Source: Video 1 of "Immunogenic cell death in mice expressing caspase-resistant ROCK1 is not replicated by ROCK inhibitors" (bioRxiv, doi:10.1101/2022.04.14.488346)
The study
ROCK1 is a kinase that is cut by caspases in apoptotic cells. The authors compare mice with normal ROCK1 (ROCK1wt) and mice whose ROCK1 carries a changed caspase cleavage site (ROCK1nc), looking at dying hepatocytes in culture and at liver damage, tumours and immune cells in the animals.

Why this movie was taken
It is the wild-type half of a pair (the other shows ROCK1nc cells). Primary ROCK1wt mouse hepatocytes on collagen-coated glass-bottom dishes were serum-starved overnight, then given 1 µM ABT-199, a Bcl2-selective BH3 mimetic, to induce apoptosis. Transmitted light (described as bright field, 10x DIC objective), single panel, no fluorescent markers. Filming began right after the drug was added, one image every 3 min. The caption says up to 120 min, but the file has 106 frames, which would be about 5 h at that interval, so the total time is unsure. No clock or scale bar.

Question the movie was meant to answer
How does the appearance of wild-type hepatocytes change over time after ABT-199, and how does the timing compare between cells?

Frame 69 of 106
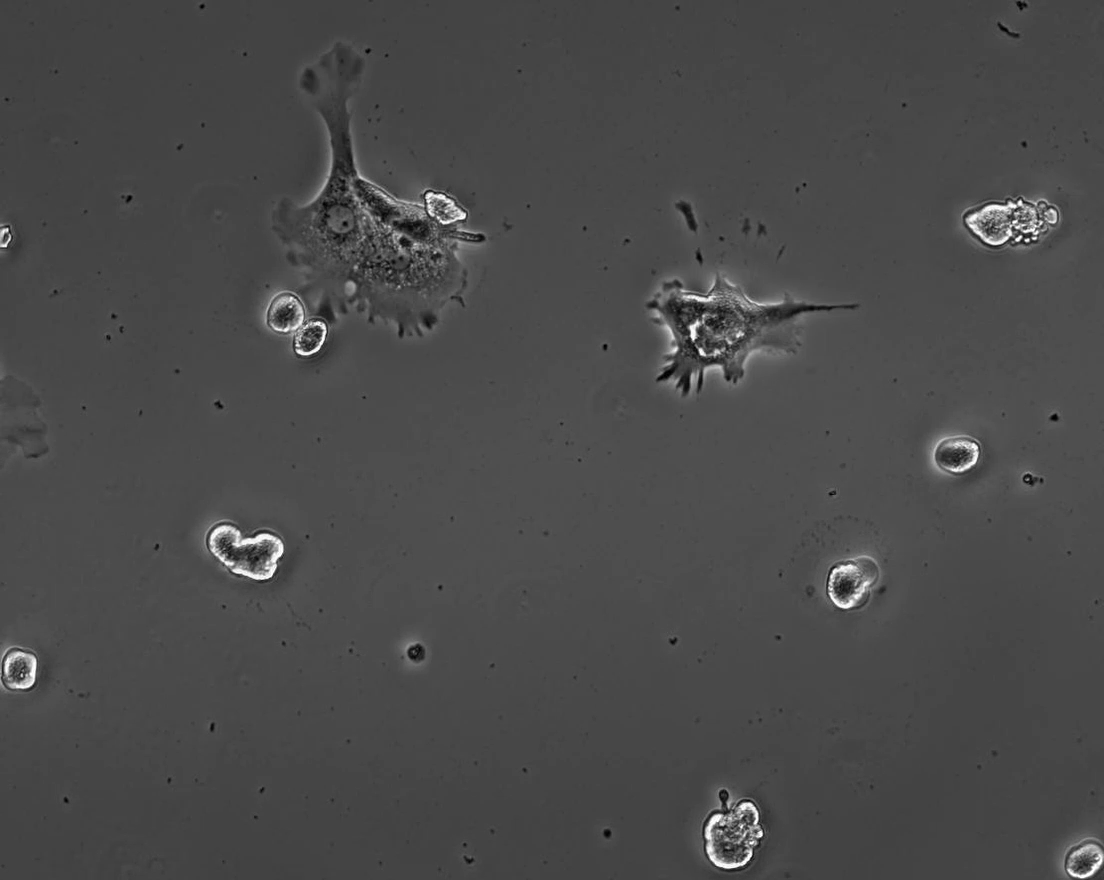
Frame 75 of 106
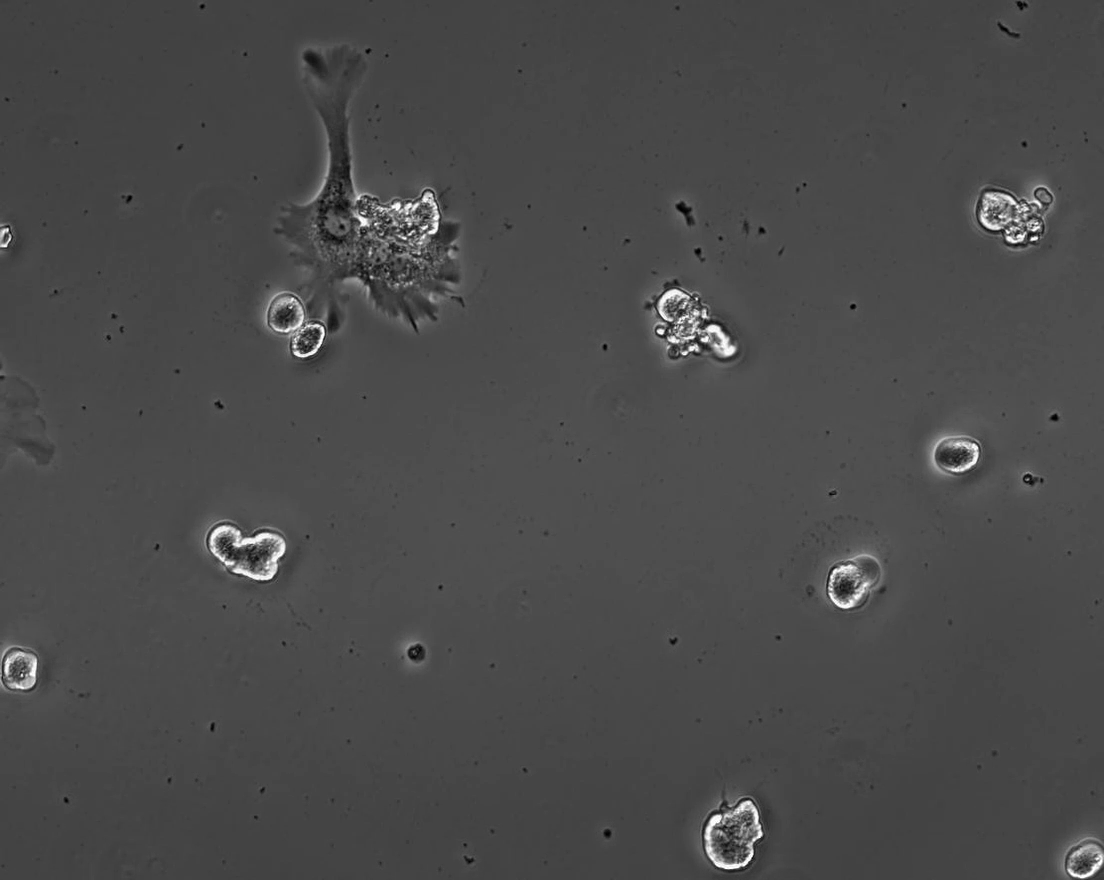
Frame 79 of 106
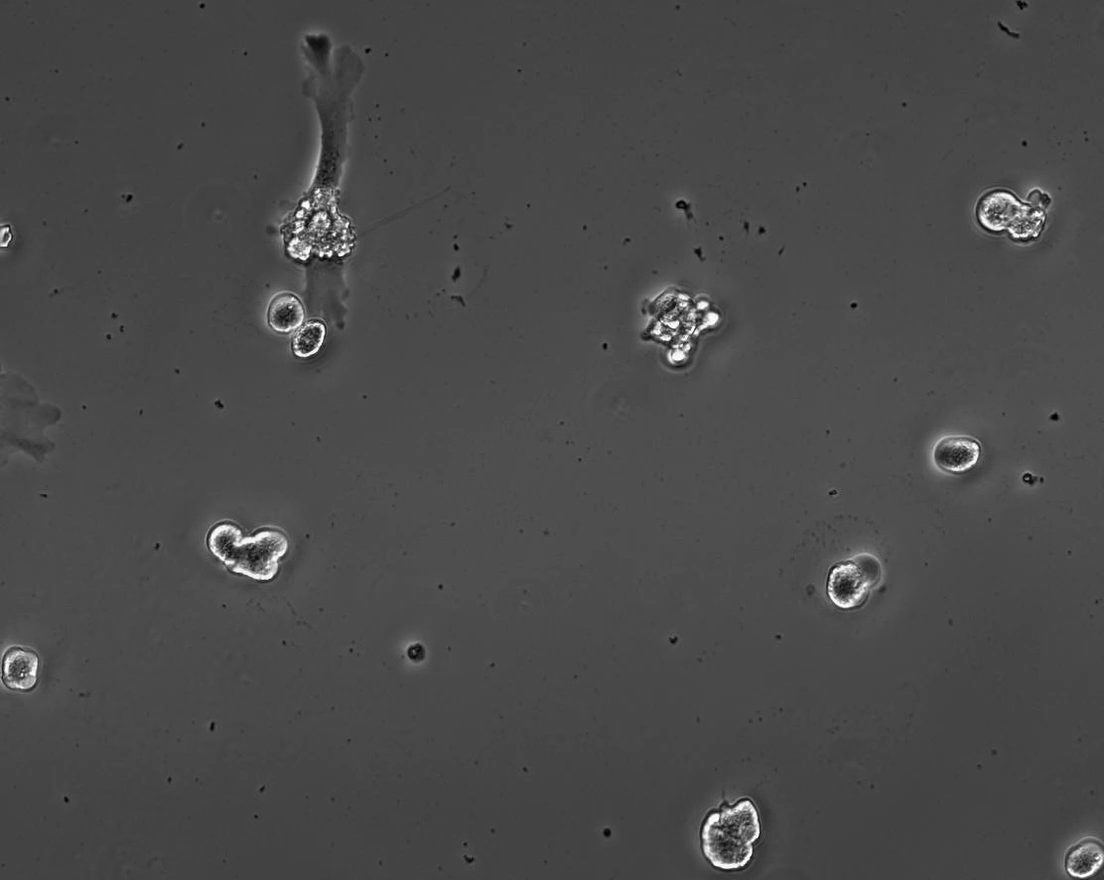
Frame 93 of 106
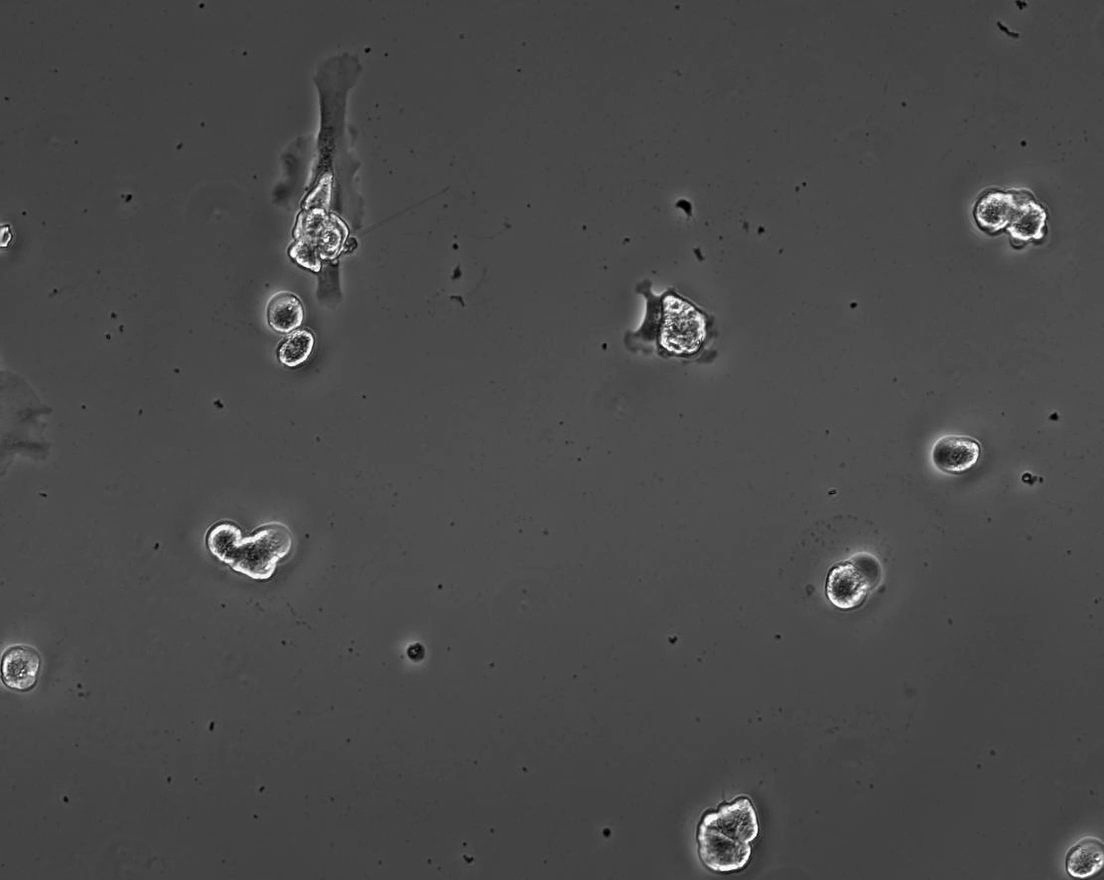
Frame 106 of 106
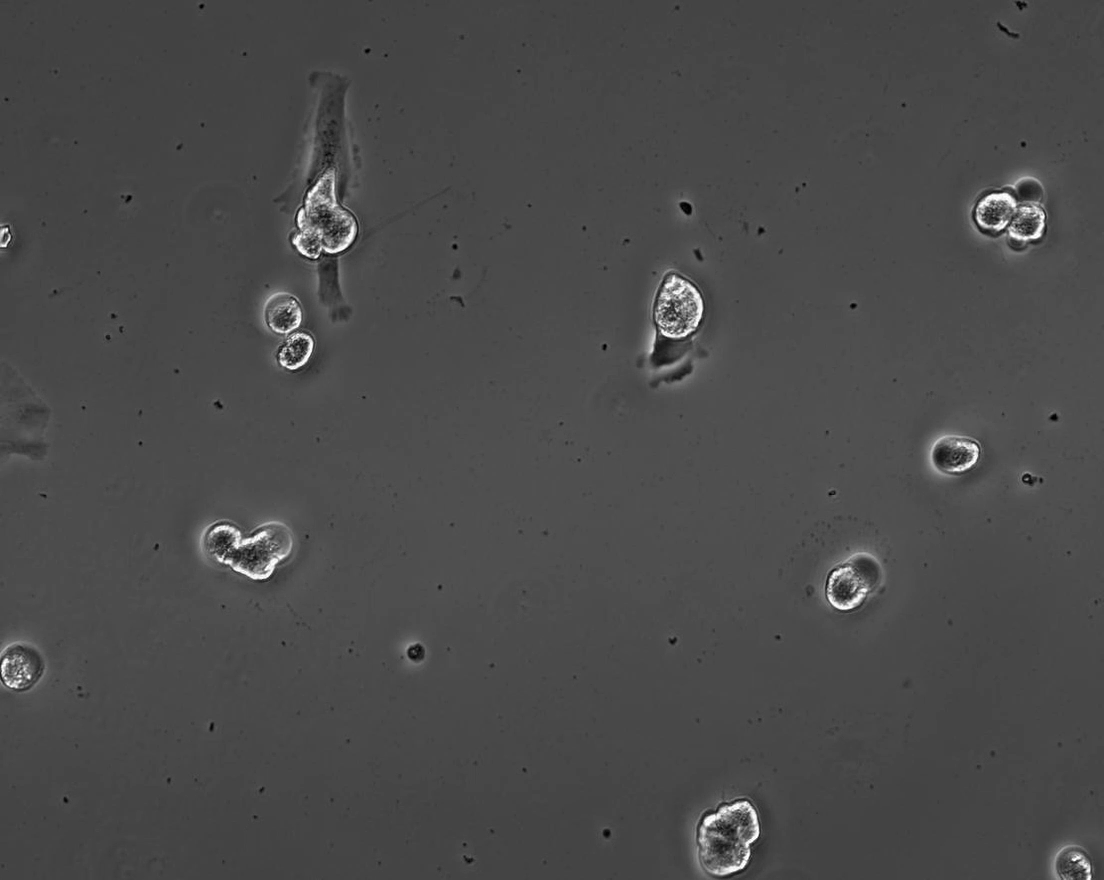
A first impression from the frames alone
A rounded, unblebbed hepatocyte probably spreads again after its neighbour's death contraction. At frames 71-76 a smooth refractile lobe recoils together with a blebbing part but keeps feet on the collagen. It loses its bright rim by frame 79, and a dark lamella then spreads from that side (frames 80-93). By frames 100-106 a ruffled sheet lies along the lower side instead, and the corpse is drawn into a teardrop. Rounding alone is therefore an unsafe mark of apoptosis here: a living cell may be pulled round by its partner's contraction and then recover. A real reversal of early apoptosis (anastasis) is possible but needs more evidence than mechanical rounding. If cleaved ROCK1 powers the pull, death contraction exerts force on survivors, which could matter in liver tissue.

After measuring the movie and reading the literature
Rounded liver cell flattens and crawls beside corpse
In one of seven cell deaths next to a living partner in this film, the partner became a smooth ball for about five frames, then flattened, put out a ruffled sheet and moved around the corpse, so in that case rounding alone did not mean death.

What cannot be tested comes first: without labels, a caspase reporter or force measurements, this film cannot show why the cell rounded. And the count is small. Of seven deaths beside a spread partner, in five islands, one partner rounded fully and respread, one bulged and flattened, and five stayed flat. None of three islands in the ROCK1nc film shows it; one of seven against none of three says nothing about ROCK1.

That one event is clear to the eye. From the first frame a ridge separates a small cell with two small nuclei from a larger cell. At frames 68-71 the island collapses. The right-hand part blebs at once; the left-hand part becomes a smooth bright ball with small feet on the collagen and no blebs in frames 71-75. After that the corpse overlaps it.

The ball then flattens. Its rim brightness jumps from 136 at frame 70 to about 242 at 72-75 and declines to 111 by 83. On the same feet a grey polygon becomes a dark wedge and then a ruffled sheet. Sheet area rises from about 150 pixels to 838 at frame 95; the sheet leaves the left side and a new ruffled front lies below the corpse by 98-106.

Not every measurement helps. Isolated corpses reach 195 pixels, above the central minimum of 86. Edge activity overlaps with that of late corpse blisters in some windows. Cytoplasmic granularity, which precedes death here, did not show which cell was dying, and the small cell's area may also be granular before collapse. The distinction from a blister rests mainly on shape and relocation: blisters are round, rimmed and stationary.

The best account is that a living cell was pulled round, or lost its footing, as its neighbour contracted, and then respread. Its own contraction, brief reversal of early apoptosis, or a hidden third cell are less likely but open. Survivors elsewhere lie under corpses for 17-22 frames before dying themselves, so lasting survival is not implied.

The source paper shows isolated cells in Figure 1 and does not mention survivors in the passages read. Pulling by apoptotic cells and neighbour lamellipodia are established in epithelia. What remains new is one full rounding and respreading in a primary liver-cell island. It is a caution that rounding alone can, at least once, mark a living cell as dead.

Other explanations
1. A living cell rounds by its own contraction or simple loss of anchors, then respreads (about 20%). For: its top tip detaches at 69-71; 5 of 7 partners are not rounded by a dying neighbour. Against: timing within 1-2 frames of the neighbour's collapse.

2. Reversal of early apoptosis, anastasis (about 8%). For: primary mouse liver cells recover after ethanol is removed; the left cell's area may be granular before rounding. Against: smooth lobe at 71-75; drug not removed; no caspase marker.

3. The lobe belonged to the dead cell and the sheet comes from a hidden third cell (about 10%). For: overlap at 76-80. Against: same feet throughout; no third outline in frames 1-67.

4. Late corpse blister (about 2%). Blisters occur in corpses E and F and in Video 2, and their area and activity partly overlap the weaker central values, but they are smooth, round and stationary.

5. The small-nucleus cell is non-parenchymal. Changes identity, not event; not excluded.

6. Imaging artefact, under 1%.

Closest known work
Nearest: PMC8789724 (opened), a review of mechanical communication in epithelial apoptosis. Same: dying cells are hypercontractile, load their junctions, and neighbours may put out lamellipodia. Differs: confluent epithelium, neighbours expel the dying cell. Left as new: one living cell in a small liver-cell island becoming a ball and respreading.

PMC7810754 (opened): MDCK neighbours crawl by basal lamellipodia under apoptotic cells. Differs: no transient rounding.

PMC8508646 (opened): apoptotic forces reshape neighbours in Drosophila leg. Same principle, different tissue.

PMC8087448 (opened by keyword): ROCK1 cleavage drives apoptotic contraction of fibroblasts; no matching passage on neighbours found.

PMC6170572 and PMC9293995 (opened): anastasis, including primary mouse liver cells. Differs: blebbed cells, inducer washed out, recovery over hours.

PMC5790054 (abstract only): hepatocytes can clear apoptotic cells.

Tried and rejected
Granularity as a mark of the dying cell: the right-hand cell rises from 5.0 to 11.7 by frame 40 and falls back; the left window stays at 8-12, contaminated by nuclei and edges, so uninformative. Edge activity as a test of life: overlaps with blisters in some windows. Fixed-box lobe brightness mixed lobe and corpse, replaced by an arc. First single-cell crops and the 'heart' box were misplaced and are not used. Absolute minutes are not used, because caption and frame count disagree. A Video 2 cell that starts partly rounded and spreads over frames 1-24 is not counted, as no neighbour's death precedes it; it shows that bright cells may spread without one.

